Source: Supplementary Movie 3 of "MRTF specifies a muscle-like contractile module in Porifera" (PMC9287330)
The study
The authors grow small, transparent freshwater sponges (Ephydatia muelleri) from gemmules in the lab and use drugs, staining and time-lapse imaging to ask how the cells of the sponge's water-canal system produce and control whole-body movements.

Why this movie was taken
It is one of a set testing signalling between sensory cells and the tissues that move. Earlier work indicated that ink particles activate ciliated sensory cells, which release nitric oxide. Here a sponge treated with L-NAME, an inhibitor of nitric oxide synthase (20 µM in the figure legend, 50 µg/mL in the methods), is challenged with Sumi ink diluted 1:1000. Single panel, grayscale transmitted light on an inverted microscope; no fluorescent marker. Water enters through incurrent canals and leaves through excurrent canals; the authors measured the diameters of both. The printed clock runs from 00:00 to 60:00 (minutes:seconds), with 181 frames about 20 s apart. No scale bar is visible. The exact moment of ink addition is not marked.

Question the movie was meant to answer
What, if anything, do the canals and body of a sponge do after an ink challenge when nitric oxide synthesis is inhibited?

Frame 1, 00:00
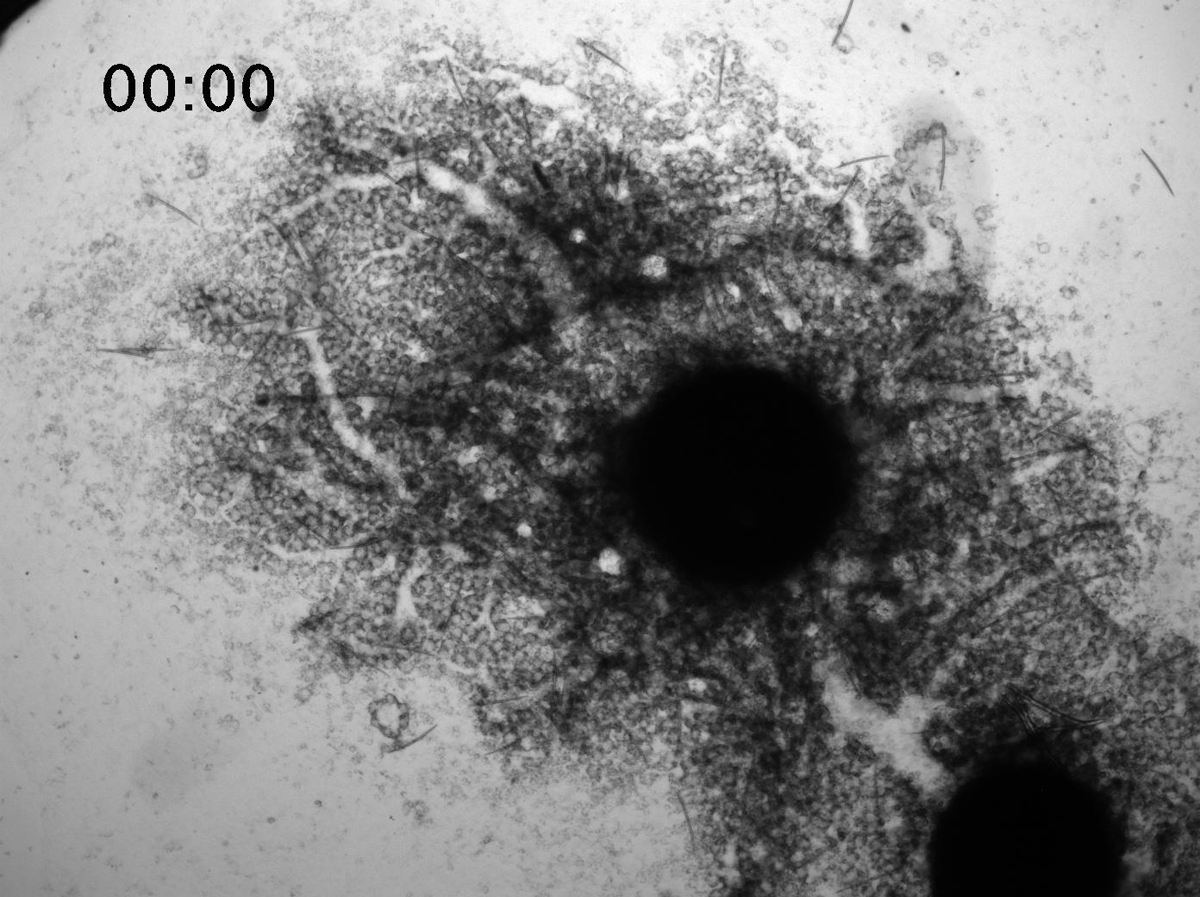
This is a young *Ephydatia muelleri* spread as a thin, transparent sheet around two opaque gemmule husks, which suggests two hatchlings that have fused or lie in contact. Siliceous spicules brace the tissue, and the small rounded units packed between the canals are probably mostly choanocyte chambers. In freshwater sponges, the flagella of these chambers draw water through surface pores and incurrent canals, then drive it along excurrent canals to a chimney-like osculum. The smooth, out-of-focus lobe projecting from one edge may be that osculum, though this view cannot confirm it.

Sponges lack neurons and muscle, but the pinacocytes lining their canals and covering the body can contract. In other work, irritants such as ink trigger a slow "sneeze" in which excurrent canals swell and then contract, flushing the system. Ciliated sensory cells are thought to relay the stimulus through nitric oxide. L-NAME should reduce its synthesis, so this movie tests whether the response still occurs.

At the start the system looks relaxed: several pale canals are open, and the tissue between them is spread rather than bunched. The long canals that widen toward the body's interior are probably excurrent, but transmitted light alone does not settle that. One frame shows neither flow nor whether ink has arrived, so this serves as the baseline for canal width.

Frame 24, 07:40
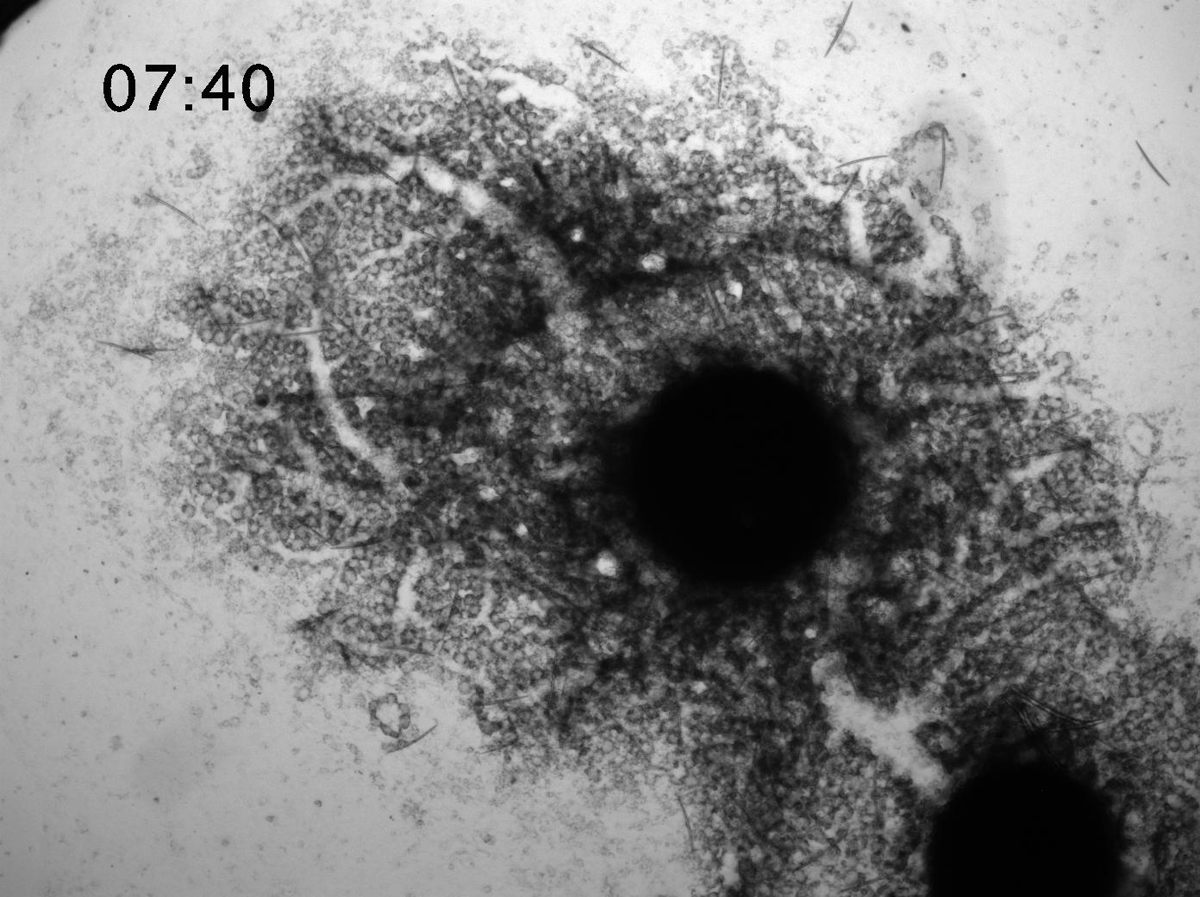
The sponge has not sneezed in these first minutes, but its canal system is slowly adjusting. The long canals stay open, and the probable excurrent trunk on the gemmule's flank becomes easier to follow inward, with a slightly beaded outline. The canal by the second gemmule also looks a little fuller and better defined. Meanwhile the pale space at the base of the possible osculum narrows, as do some small gaps near the main gemmule. The lobe itself looks slightly broader.

These shifts build gradually over minutes, a pace that fits pinacocytes changing tension and water moving between compartments. A mild filling of excurrent canals as other spaces narrow would resemble the early inflation phase of a sneeze, but tissue moving through focus could give some of the same appearance. The body margin has not clearly retracted. With the time of ink arrival unknown, this neither shows that L-NAME blocks the response nor that a response has begun.

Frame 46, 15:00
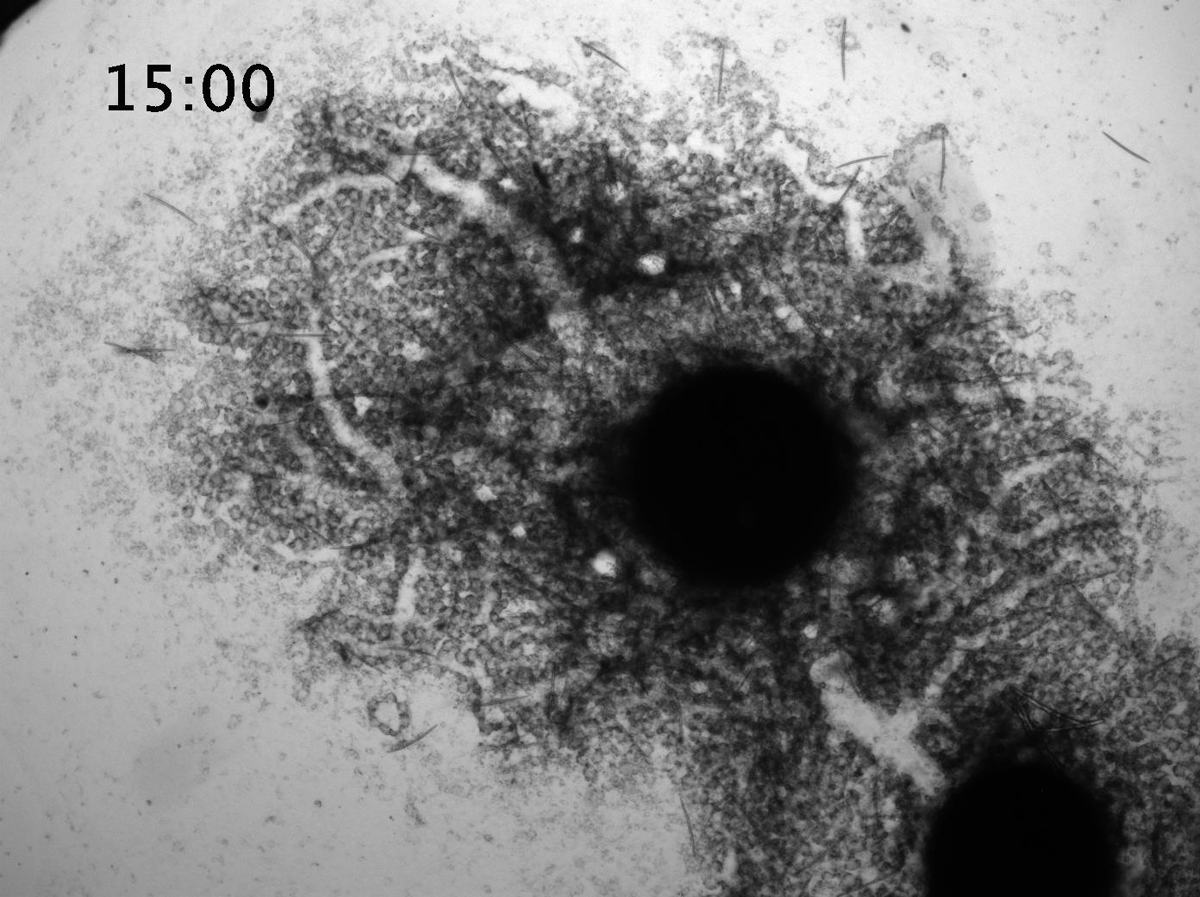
The possible osculum draws in, but the sponge does not follow with a body-wide inflation and contraction. Its broad, blurred outline shrinks mainly between about 08:20 and 11:40 and then stays small, while the pale passage at its base becomes smoother and more continuous. Over the main gemmule, the dark arched boundary fades and small pale spaces emerge beneath it, which local pressure loss, pinacocyte shortening or tilting could each produce.

In other work on this species, contraction of the osculum is the first step of a sneeze and inflation of the canals comes next (PMC3890488). Here the probable excurrent trunk and the long canal in the far lobe are only slightly wider than at 00:00, by roughly 15 to 20%, and the wide canal by the second gemmule does not share the change. A side branch of the trunk and some flank canals become easier to trace. This could be a much reduced opening phase of a sneeze, or ordinary canal adjustment; a slight focus change could also account for some of the widening. The osculum and canal lining remain mobile under L-NAME, but with ink arrival unmarked this interval cannot separate ink-driven changes from spontaneous ones.

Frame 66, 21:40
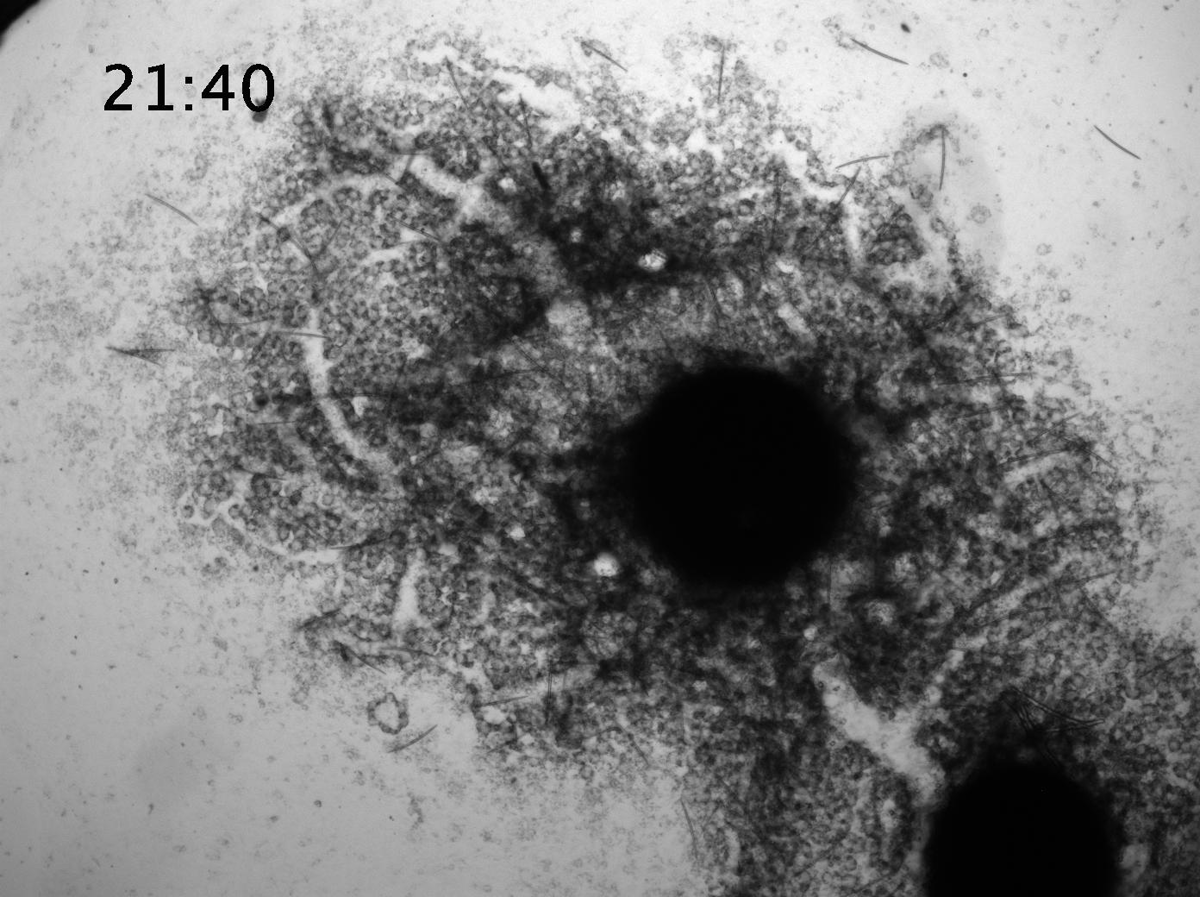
The sponge is still remodelling its canals piecemeal, with no body-wide sneeze. Several canals slim gradually, notably the one beside the possible osculum, the thin arching canal in the far lobe of the body and some on the flank toward the second gemmule. Meanwhile, a branching chain of small spaces becomes clearer along the opposite margin, and the trunk gains a short side bulge. The main trunk and the wide canal by the second gemmule remain open.

Narrowing in some places beside opening in others suggests that pinacocytes are adjusting tension locally and shifting water between compartments, though tissue moving through focus could contribute. Without clear canal identities, this cannot be read as the incurrent-excurrent exchange of a sneeze.

The possible osculum stays drawn in until about 18:40, then extends again into a paler, rounder lobe, so its earlier retraction was reversible. The trunk and the far lobe's long canal keep much the same width meanwhile, so the slight widening by 15:00 has led neither to strong inflation nor to a contraction phase. The lack of a full response so far is compatible with L-NAME weakening the relay, but the movie has no untreated comparison.

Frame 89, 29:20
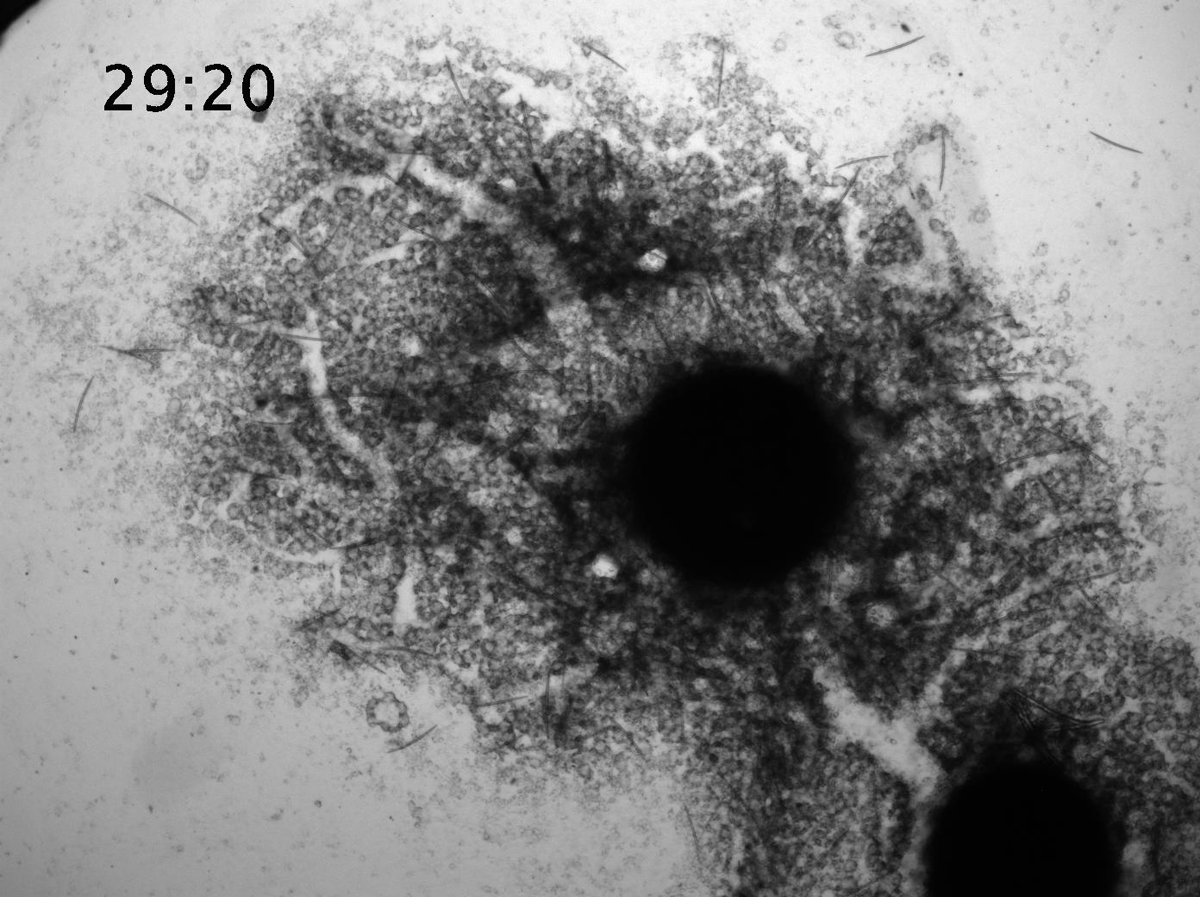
The sponge still shows no body-wide inflation and contraction, but its smaller water spaces keep rearranging. In the far lobe, several gaps between the chambers gradually shrink or fade, including one beside the long arching canal, and the branching chain that had cleared along that margin becomes less distinct. On the opposite flank, toward the second gemmule, short canals near the edge become easier to follow. The trunk persists, though its side bulge softens, while the wide canal by the second gemmule stays open but tapers more at its inner end.

This slow, uneven pattern suggests local tension changes in the pinacocytes rather than one contraction wave, although tissue shifting through focus could explain some of it. The chain's fading makes its earlier clearing look like a reversible adjustment rather than a step toward a sneeze. The possible osculum becomes paler and more pointed, which may reflect flattening or tilting as much as contraction. L-NAME has not visibly frozen the canal lining, but the movie cannot show whether ink drives these movements.

A loose spicule appears suddenly beyond the far lobe at about 28:00 and swings through a large angle over the next 40 seconds before slowing. It probably arrived from the water or from above the focal plane, so not every spicule movement at this margin need be the work of sponge cells.

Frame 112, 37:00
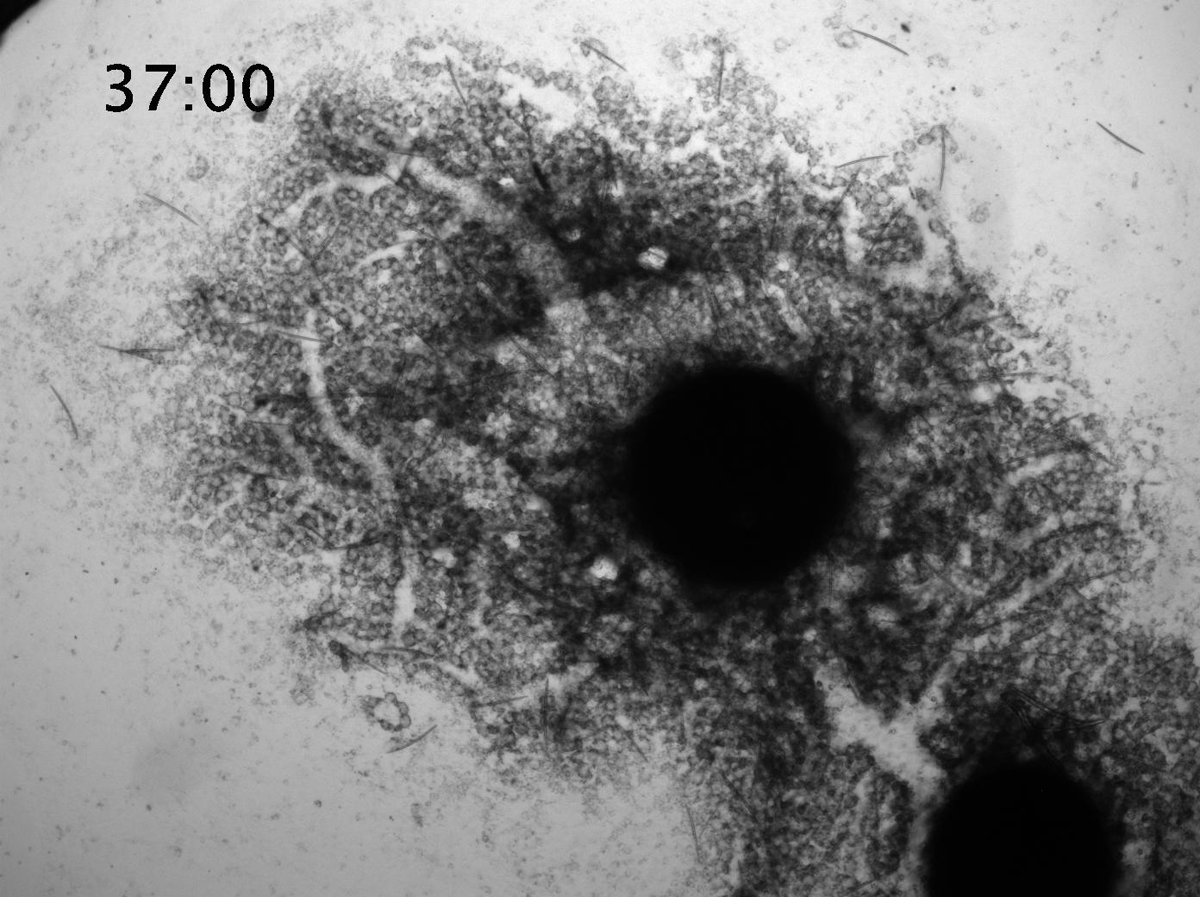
The sponge still shows no coordinated inflation and contraction, but water spaces are shifting between regions. The wide canal by the second gemmule now forks clearly, as its side branch toward the flank fills out gradually into a continuous channel. In the far lobe, the long canal can be followed further inward, while the thin arching canal beyond it fades. Small gaps along the opposite margin also shrink. Local relaxation of canal pinacocytes in one place and tightening in another could produce this, although tissue moving through focus may exaggerate it. The possible osculum broadens again into a pale, rounded lobe, so its earlier pointed shape was reversible.

Beyond the chamber-rich tissue, a few isolated spicules turn or drift while their neighbours stay put, and the one near the possible osculum reverses its direction of turning after about 33:00. Cells in the thin margin may be moving them; in other work, freshwater sponge transport cells carry spicules (PMC6322483). Water motion acting on loosely attached spicules is equally possible, especially for the one that arrived suddenly at 28:00. Better evidence of tissue movement is the slow outward slide of the far lobe's canals and chambers past fixed debris, the opposite of a whole-body contraction. L-NAME has therefore not stopped tissue movement, but whether it suppresses an ink response remains unresolved.

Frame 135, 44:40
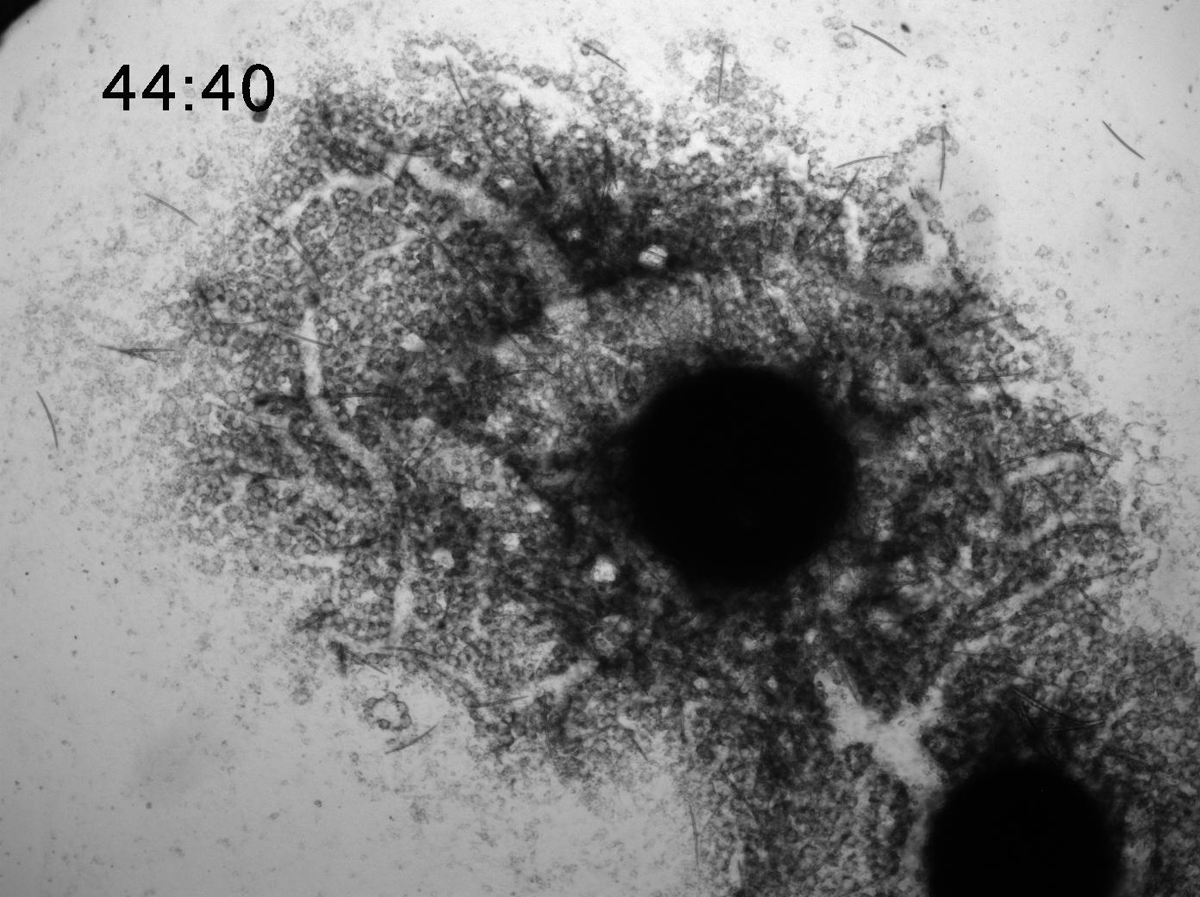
The sponge still does not sneeze: the possible osculum begins to draw in again, but the main canals do not tighten together. The lobe becomes smaller and fainter, mostly after about 41:00, through contraction, lower pressure as water leaves, or tilting. The probable excurrent trunk holds nearly the same width, although it looks duller. The long canal in the far lobe thins along its inner course, and the newly filled branch toward the flank loses some width. A shift in focus could exaggerate these small changes.

Elsewhere spaces open or persist: the trunk's side branch stays open, a rounded pale space appears between chambers in the far lobe, and a short canal near the opposite margin clears while the thin arching canal almost disappears. The wide canal by the second gemmule remains open, and the body edge does not retract. Retraction of the osculum without inflation of the trunk is therefore a local change rather than a sneeze. Residual contractility under L-NAME is plausible, but a link to ink remains unproven. An isolated marginal spicule keeps drifting outward, so the marginal movement continues too.

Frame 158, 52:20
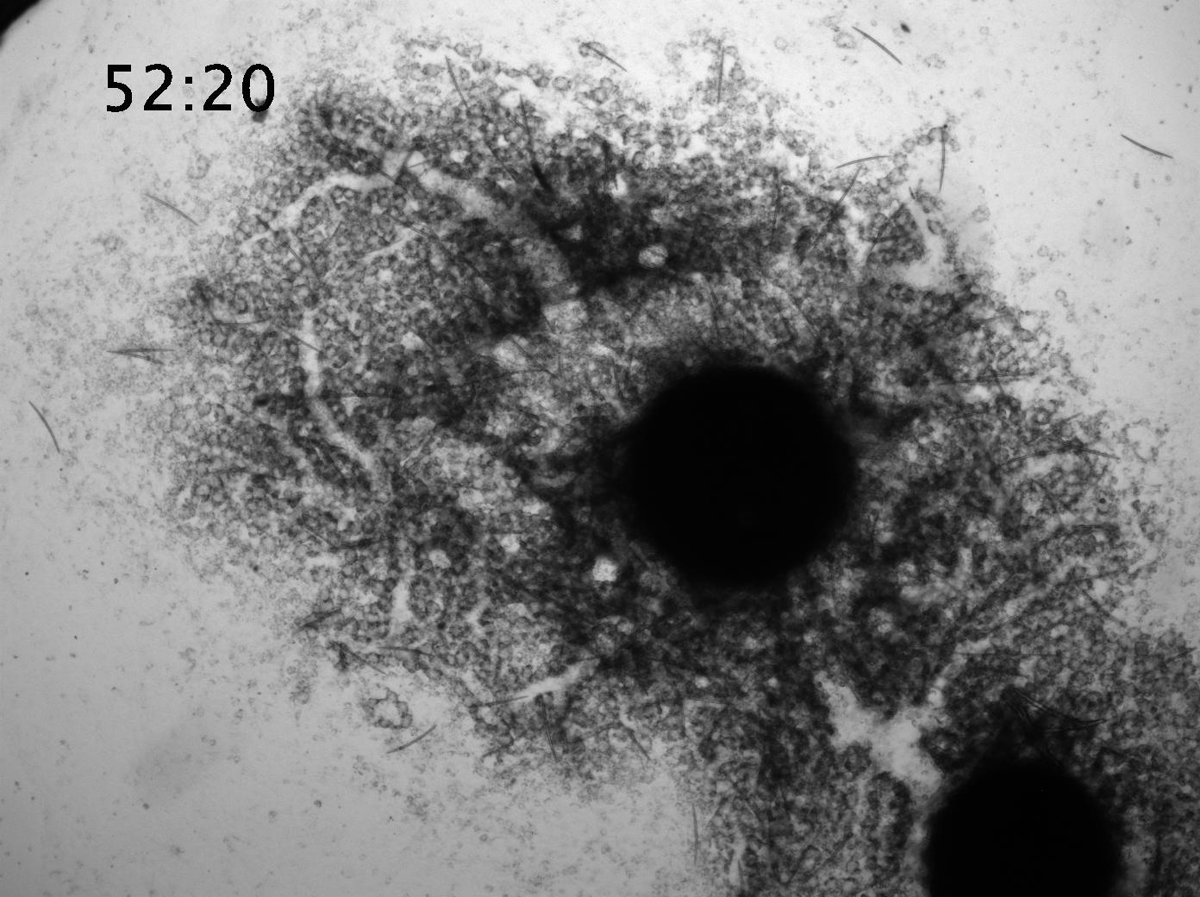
The possible osculum keeps retracting while the sponge shows no coordinated sneeze. The lobe shortens and its top withdraws toward the body edge, continuing the change seen at 44:40. The probable excurrent trunk keeps the same width over these minutes, so this retraction comes with neither inflation nor collapse of the main canal. The long canal in the far lobe becomes slightly narrower, while the trunk's side branch can gradually be traced further toward the body edge. The arched canal on the flank near the possible osculum and some gaps between chambers fade, and a short forked space emerges near the far lobe's lower edge.

Locally relaxing and contracting pinacocytes could produce this exchange, though tissue moving through focus may account for some fading. The osculum may be contracting on its own, losing pressure, or tilting. The wide canal by the second gemmule stays open and the body edge does not retract, which argues against a delayed contraction phase. L-NAME clearly leaves canal movement possible. The pattern fits a weakened ink response, but without a control it could equally be spontaneous activity. Isolated marginal spicules keep shifting and turning.

